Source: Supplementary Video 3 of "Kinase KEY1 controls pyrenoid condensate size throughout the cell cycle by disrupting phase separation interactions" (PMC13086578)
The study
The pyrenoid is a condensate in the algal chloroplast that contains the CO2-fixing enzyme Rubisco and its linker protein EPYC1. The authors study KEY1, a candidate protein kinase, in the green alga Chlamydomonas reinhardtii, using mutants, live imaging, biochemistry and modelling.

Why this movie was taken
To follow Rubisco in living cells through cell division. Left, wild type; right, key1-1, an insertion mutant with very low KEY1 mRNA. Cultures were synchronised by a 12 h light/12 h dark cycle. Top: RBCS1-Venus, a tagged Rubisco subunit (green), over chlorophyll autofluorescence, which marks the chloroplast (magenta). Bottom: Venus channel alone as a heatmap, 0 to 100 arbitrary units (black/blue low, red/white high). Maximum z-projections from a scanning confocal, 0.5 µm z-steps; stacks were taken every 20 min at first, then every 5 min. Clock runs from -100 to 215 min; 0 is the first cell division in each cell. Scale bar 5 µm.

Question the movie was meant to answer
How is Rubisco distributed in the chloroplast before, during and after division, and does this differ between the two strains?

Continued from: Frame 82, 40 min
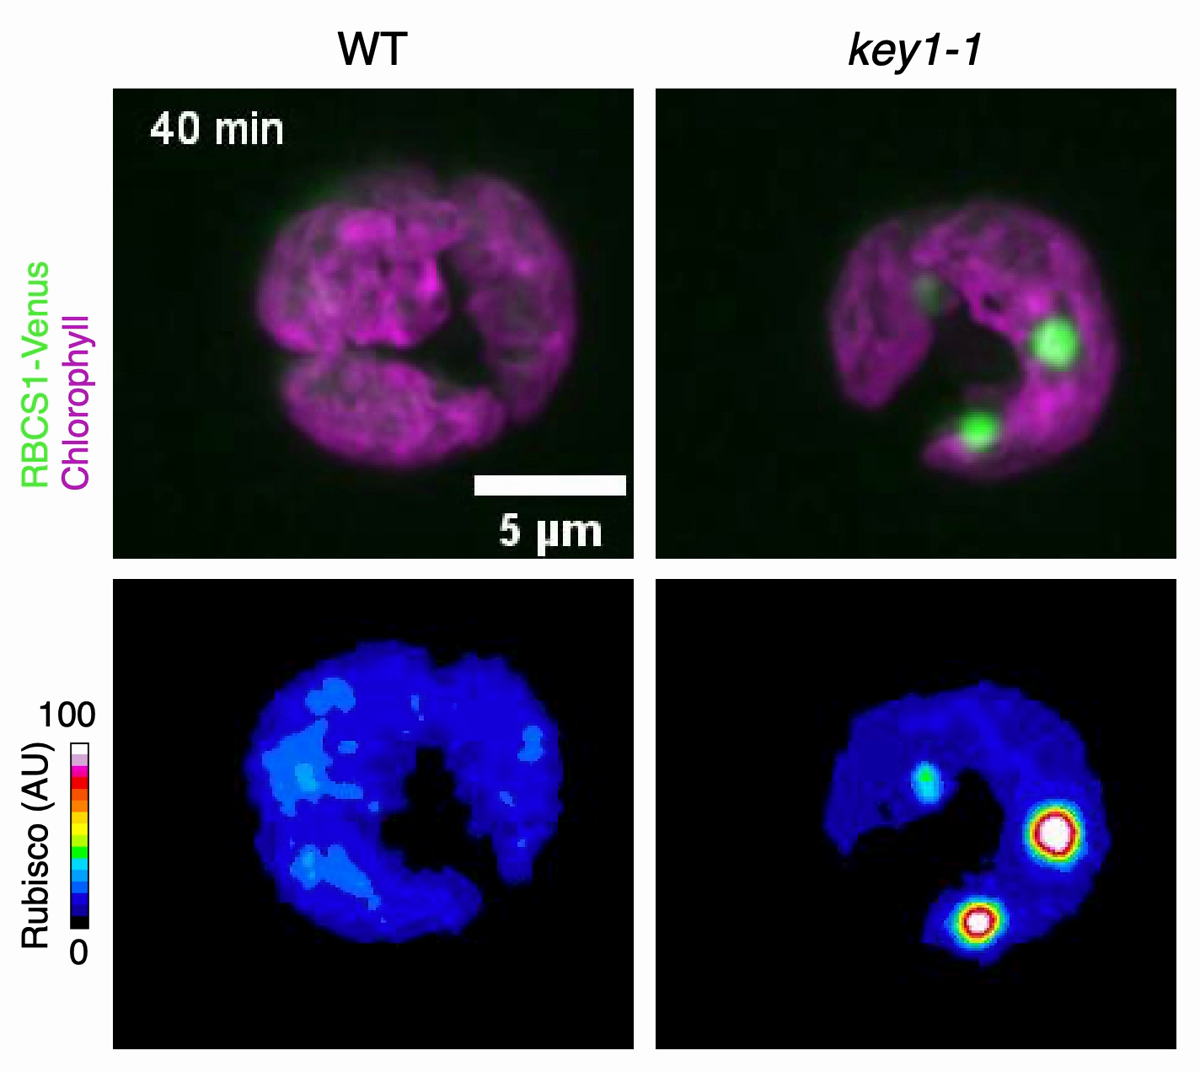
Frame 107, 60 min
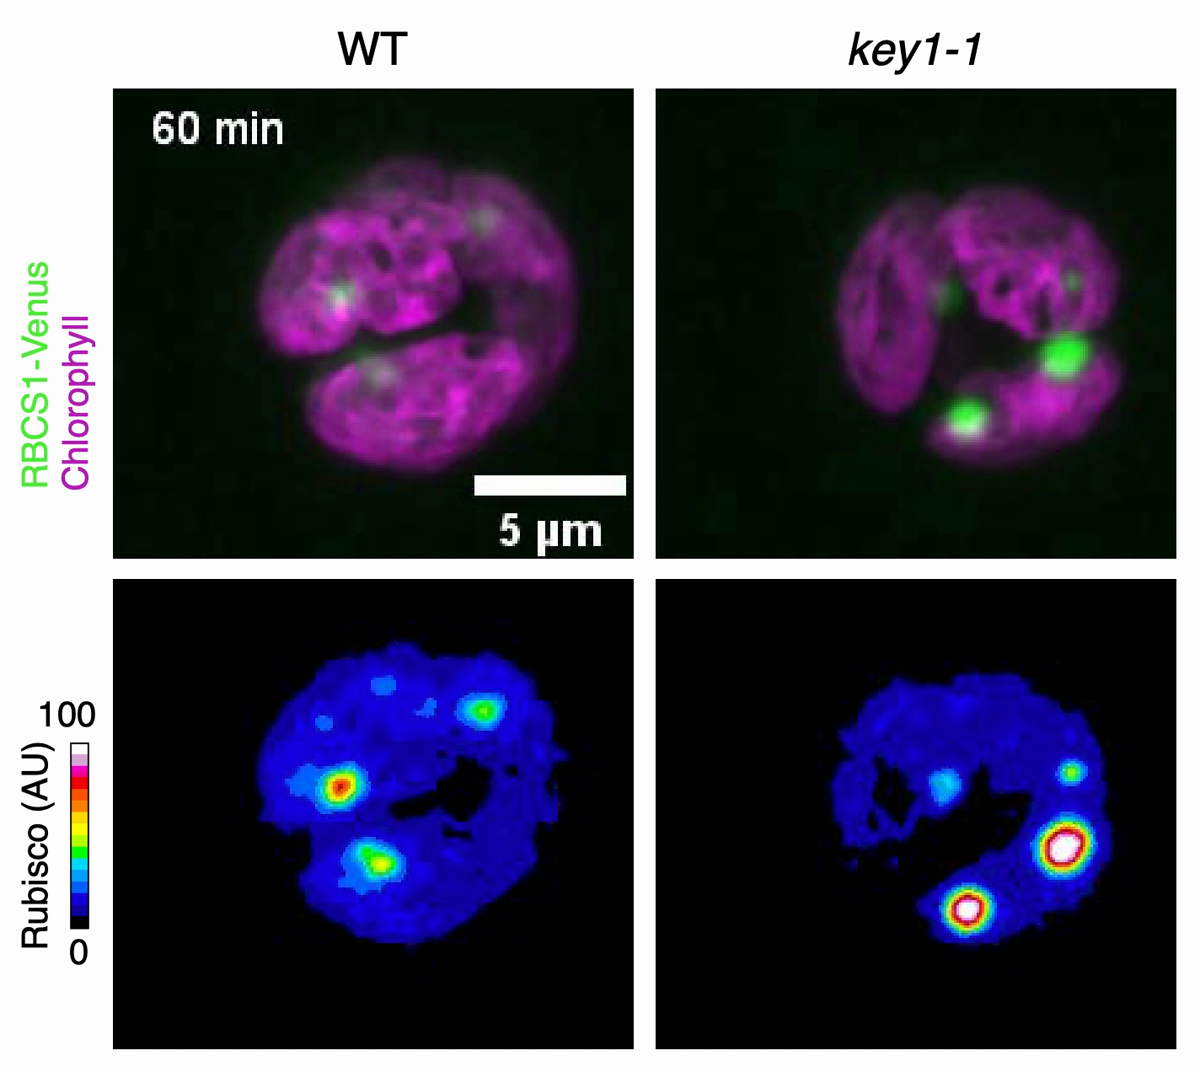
The wild-type cell rebuilds pyrenoids as its second cleavage finishes, one in each clearly visible chloroplast lobe. RBCS1-Venus foci stand out in two lobes by 45 min and in the third by 55 min, then mostly brighten while the diffuse patches around them shrink, as expected if each condensate draws in local stromal Rubisco. EPYC1 probably regains its grip on Rubisco, perhaps as KEY1 activity falls and a phosphatase prevails. The staggered timing fits separate nucleation in each lobe. A faint spot lies where a dim, deeper lobe shows behind the one with the brightest focus, so it could be a fourth.

In key1-1, a second furrow opens beside a bright condensate and appears to split it very unequally. The condensate stretches by 50 min, and by 55 min a small droplet sits beside it, then separates into the neighbouring lobe. The prior stretching, and a loss of roughly a tenth of the large condensate's area as the droplet appears, favour fission over new nucleation. The older small condensate dims further. The earlier crease is now a gap, with both large condensates apparently going to one lobe, so inheritance looks strongly unequal.

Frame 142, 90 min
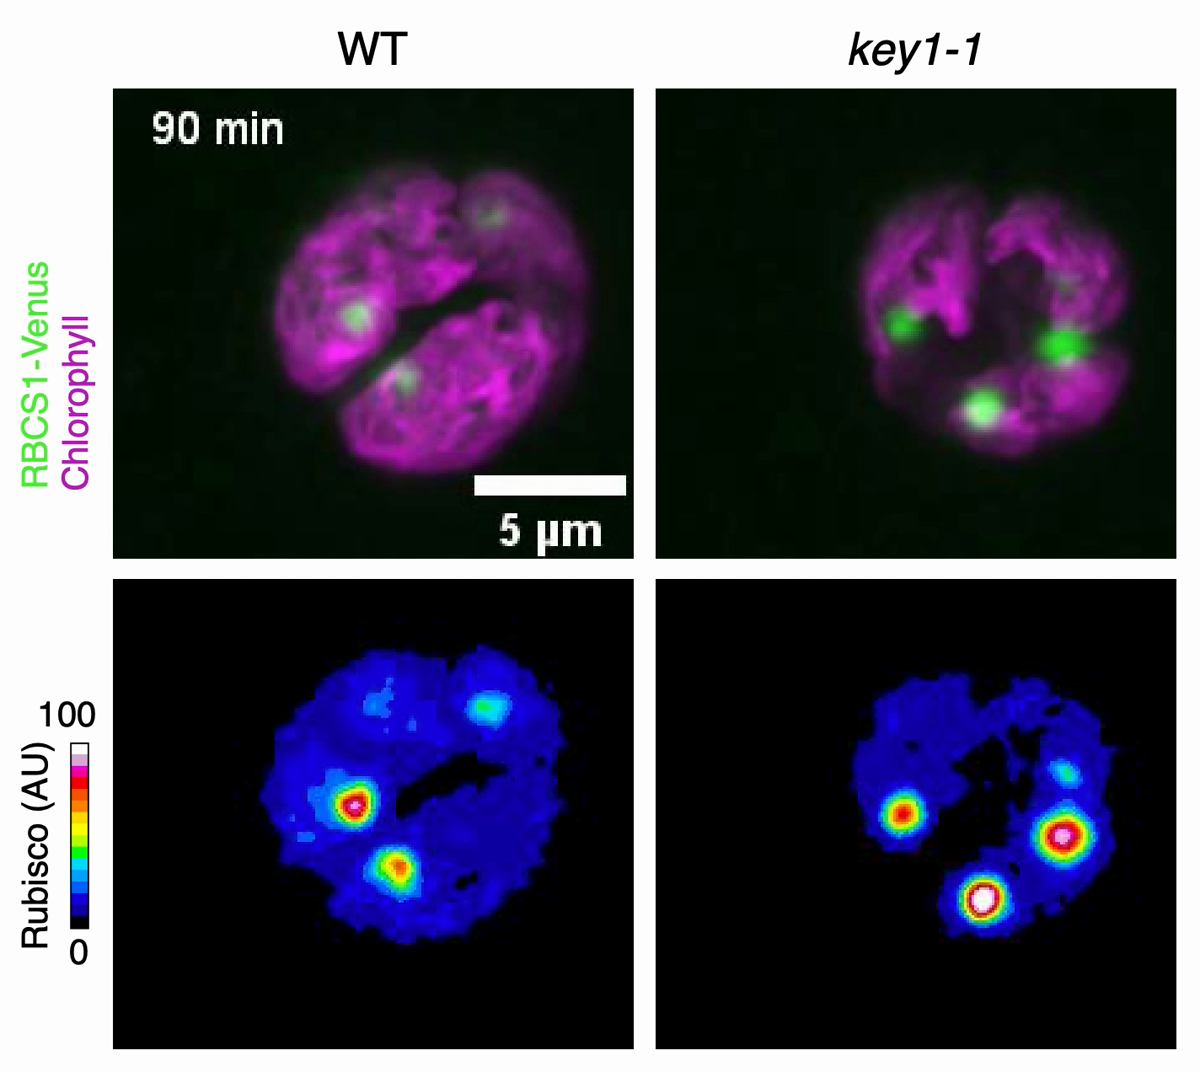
The wild-type cell largely finishes its first wave of pyrenoid rebuilding. RBCS1-Venus in the two lobes beside the main cleft brightens until about 75–80 min, then levels off, as expected if most stromal Rubisco available for condensation has been drawn in; the stroma is dimmest at about the same time. The third lobe's focus stays weak and ends slightly dimmer, and the possible fourth never sharpens. Those lobes may lie deeper or have condensed less Rubisco.

In key1-1, the older small condensate brightens severalfold, mostly by 80 min, while moving outward over its lobe, which reshapes as it separates more clearly from its neighbour. My suggestion that this condensate was losing Rubisco to the others now looks doubtful: it may be gathering stromal Rubisco, or simply rising into a better-imaged depth. The probable fission droplet fades instead, perhaps too small to be stable or moving deeper. The large condensate beside it loses its saturated core gradually through the interval, though its overall size holds, so it may be sinking or giving up a little Rubisco. The other stays saturated and the stroma doesn't brighten, so general dissolution remains unsupported. Three lobes now lie near substantial or small condensates, leaving inheritance uneven.

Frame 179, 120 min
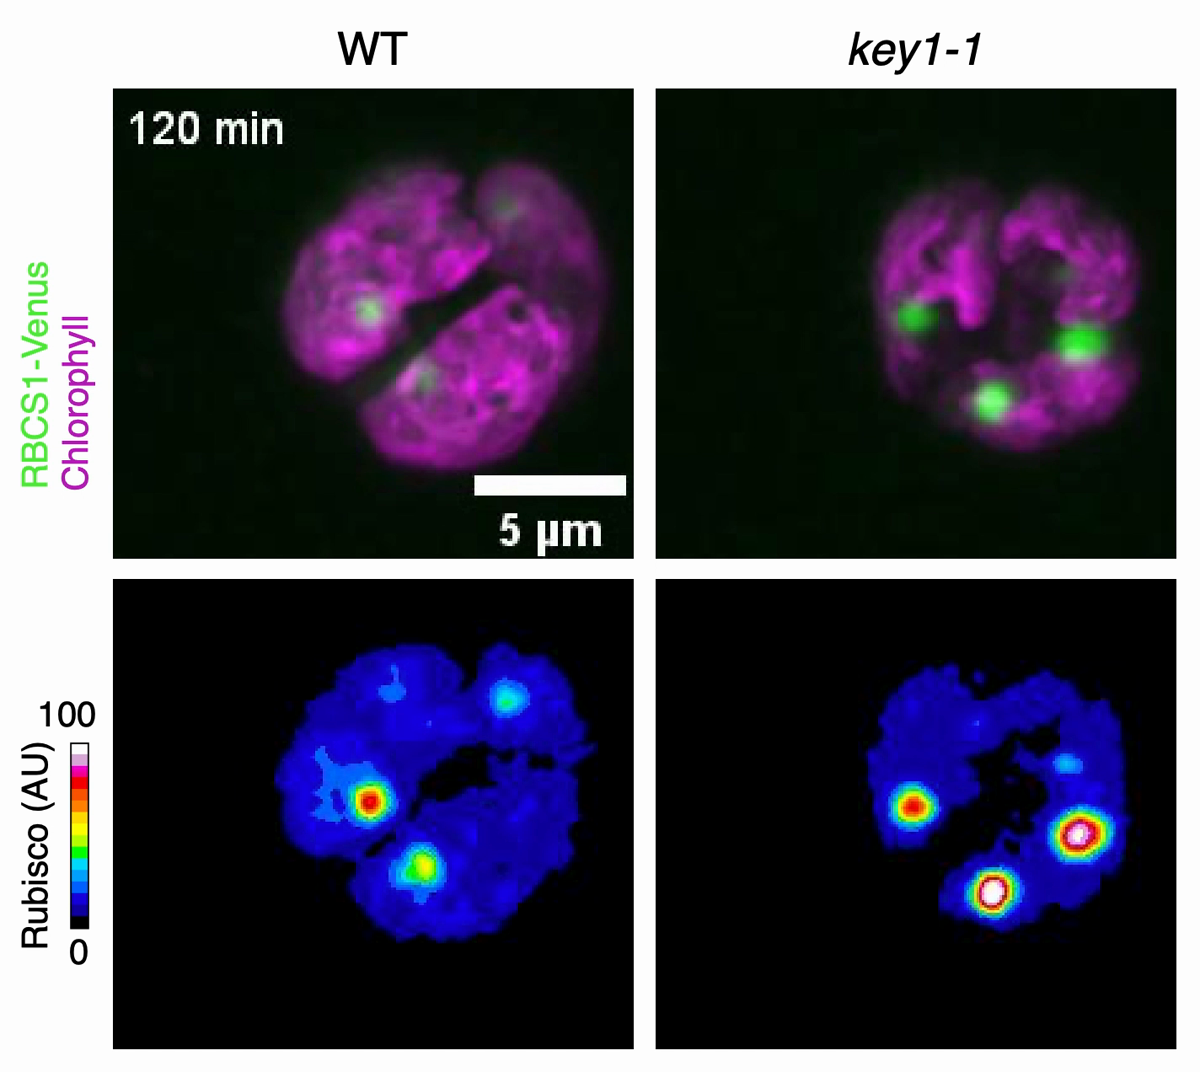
Both cells settle into a plateau: neither starts another cleavage, and each keeps the Rubisco arrangement left by its divisions. In wild type, the two brighter rebuilt pyrenoids stay compact but dim slightly, while the third flickers around a low level and the possible fourth remains only a weak patch. Diffuse RBCS1-Venus beside the brightest pyrenoid persists without clearly spreading through the lobe, so this isn't a second dissolution; mild bleaching or a depth change could explain the slow decline. Re-condensation has probably reached a balance between dense and dilute Rubisco, leaving the lobes with unequal pyrenoids.

In key1-1, three substantial condensates hold their places and sizes. The large one that had dropped below saturation touches it again from 105 min, but with a much smaller saturated core than at 60 min, so its earlier drop is only partly reversed. Its outline hasn't shrunk, so a depth change is as likely as a small Rubisco loss. The older small condensate stops brightening, and the probable fission droplet flickers but survives, showing no rapid dissolution or coalescence with its neighbour. Extra condensates can therefore outlast division.

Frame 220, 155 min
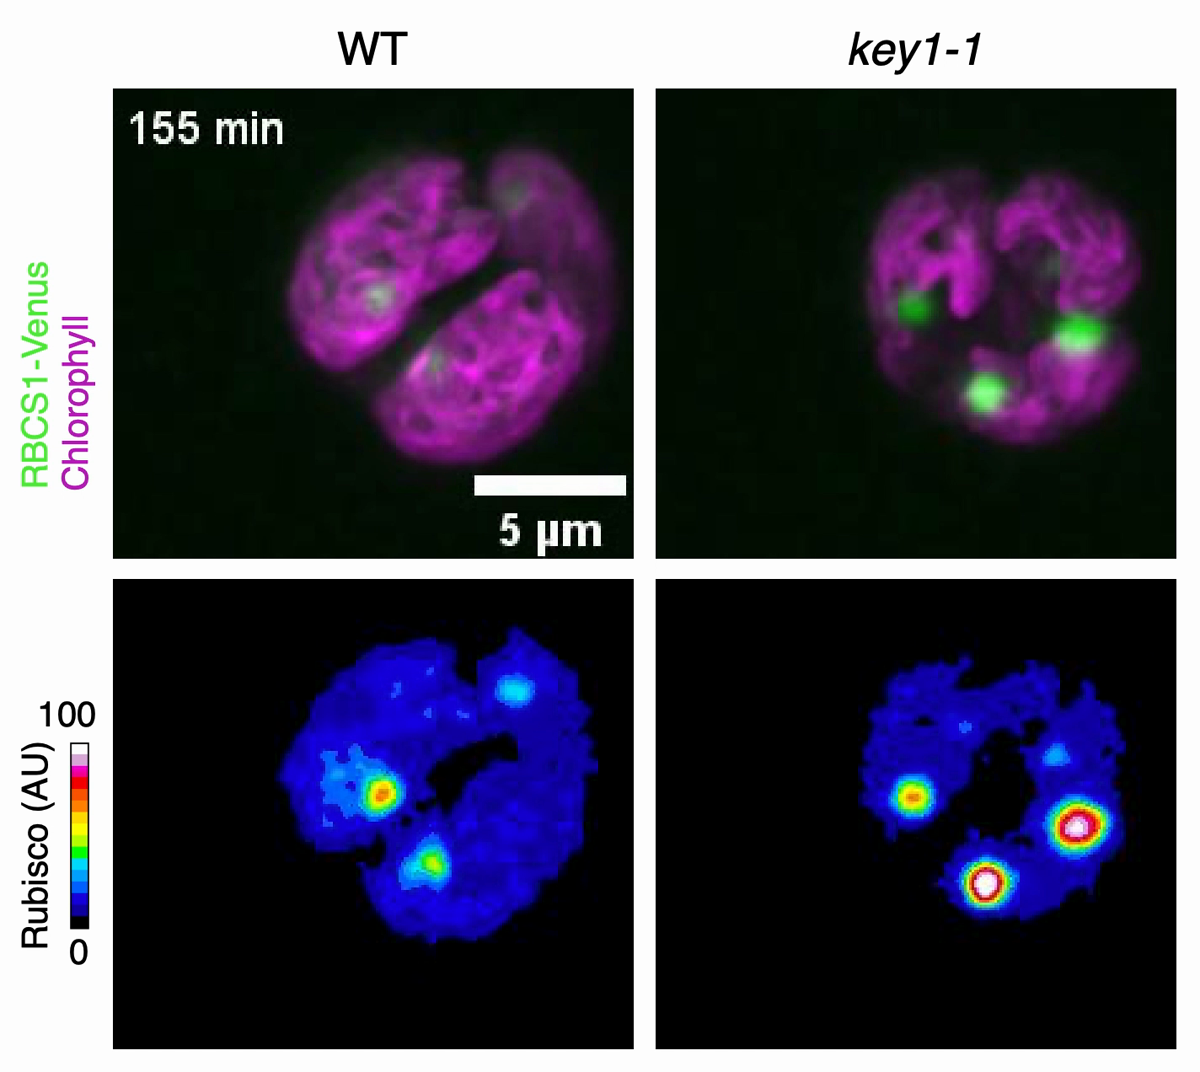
Both strains hold their post-division arrangement: no new cleavage starts, and the daughters stay clustered, probably still inside the mother wall. In wild type, the brightest rebuilt pyrenoid dims and its neighbour shrinks by nearly a third at the same intensity threshold, while the third falls to a weak spot. Stromal RBCS1-Venus shows at most a slight gain, far less than before division, so a second wave of dissolution is unlikely, though a slow leak isn't excluded. The older small condensate in key1-1 dims gradually too, without stromal gain. Such parallel decline fits bleaching from repeated imaging, though focal drift could add to it and saturation would hide similar loss in the two largest condensates.

In key1-1, those two remain separate, and the probable fission droplet, now fainter, is still there about 95 min after separating. If cytokinesis is complete, membranes now prevent Rubisco exchange between daughters, locking in unequal inheritance. If the two large condensates share one chloroplast, their survival instead suggests that coalescence and ripening are too slow to restore a single pyrenoid on this timescale.

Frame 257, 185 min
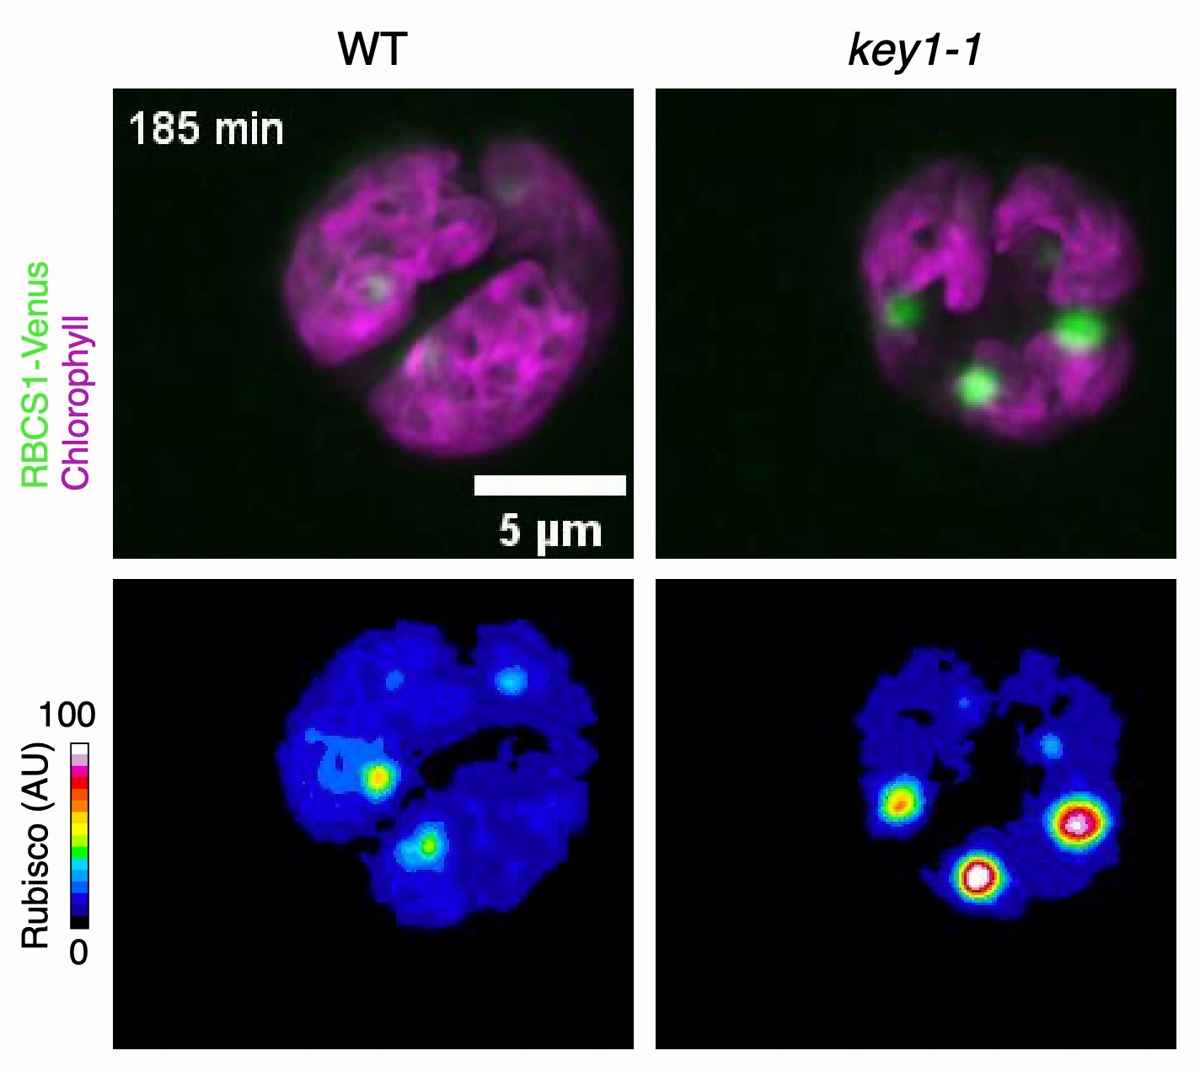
Neither strain rearranges its Rubisco, so the post-division state is now long-lived compared with wild type's rapid dissolution before cleavage. In wild type, the two main rebuilt pyrenoids hold their places but keep shrinking slowly, each by about a quarter at a fixed intensity threshold, and the third stays weak. Stromal RBCS1-Venus doesn't clearly rise, so bleaching, depth or a slow leak could all contribute. The faint spot over the lobe with the brightest pyrenoid persists without growing, so it could be a minor condensate, the weak pyrenoid of a deeper lobe behind it, or background.

In key1-1, the older small condensate flickers without a clear further decline, so uniform bleaching would not easily explain the whole wild-type loss. One large condensate repeatedly dips just below saturation and recovers, while the other stays saturated, so any Rubisco loss is small. The probable fission droplet holds at a low level about 125 min after separating. In a shared stroma, ripening should favour its large neighbour, so its survival fits either a chloroplast envelope between them or very slow exchange. With no coalescence or renewed dissolution, nothing here corrects the mutant's uneven Rubisco distribution.

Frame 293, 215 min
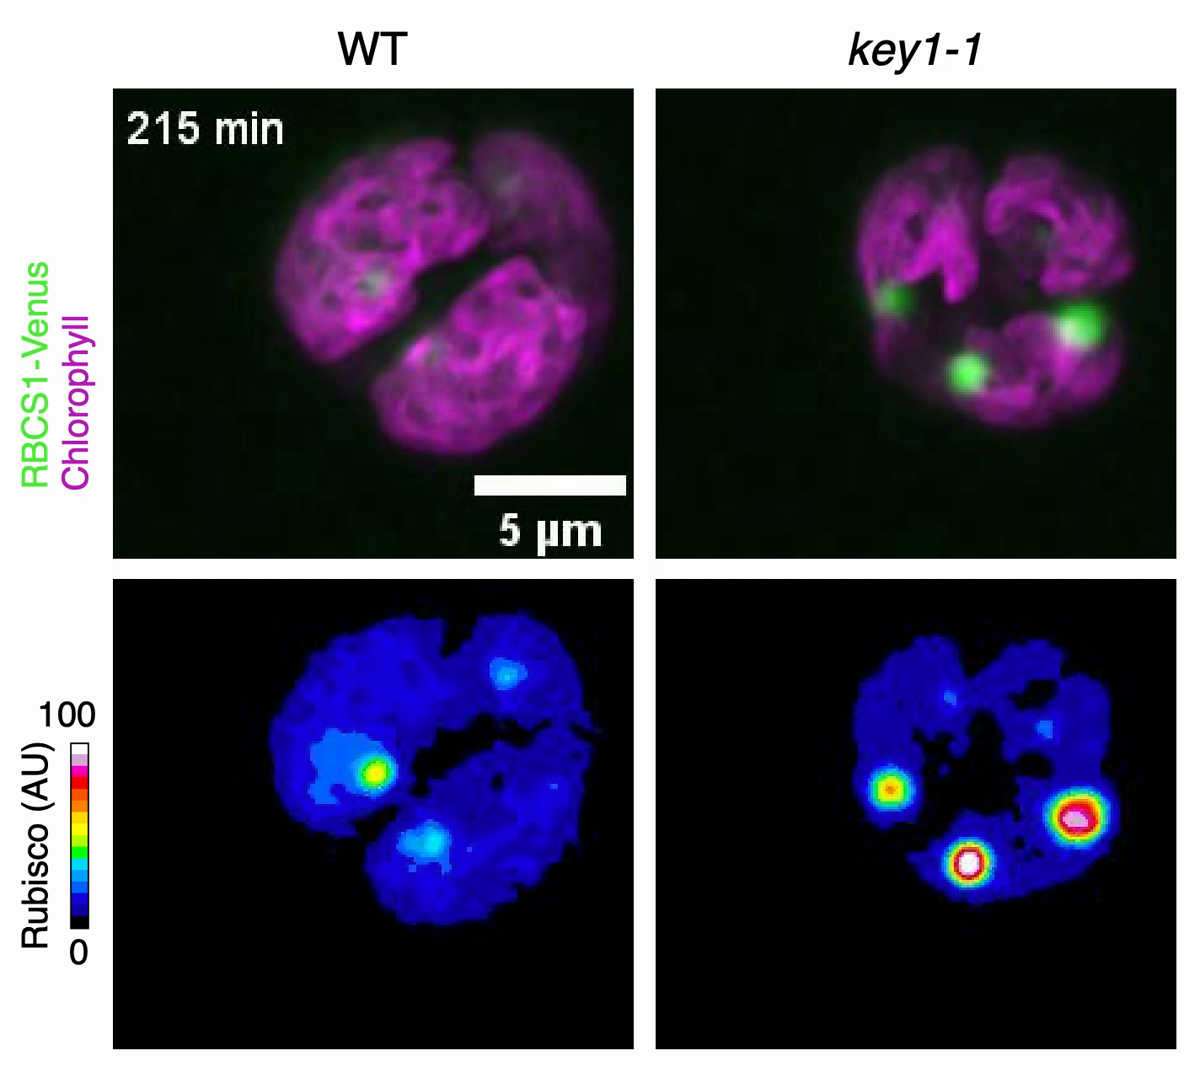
Both strains end the movie in their post-division state, with no further cleavage or wave of dissolution. In wild type, the brightest rebuilt pyrenoid holds with slight dimming, while its neighbour fades unevenly until its bright core is lost. The stroma gains little or nothing, so a depth change, bleaching or a slow leak are likelier than renewed dissolution. The faint extra spot over the brightest pyrenoid's lobe drops to stromal level, so it was either background or a minor condensate that didn't last.

In key1-1, the two large condensates stay near the top of the scale and the older small one only flickers. Since that unsaturated mutant condensate barely dims, bleaching alone is a poor explanation for the wild-type neighbour's fading. The probable fission droplet dims until it barely stands out from other weak specks, so slow loss to ripening, bleaching or depth are all possible.

Over the whole movie, wild type dissolves its Rubisco condensate before division and rebuilds new ones afterward, whereas key1-1 carries condensates through and passes them on unevenly. That supports a need for KEY1 in dissolution, but one cell per strain can't show that it acts by phosphorylating EPYC1.

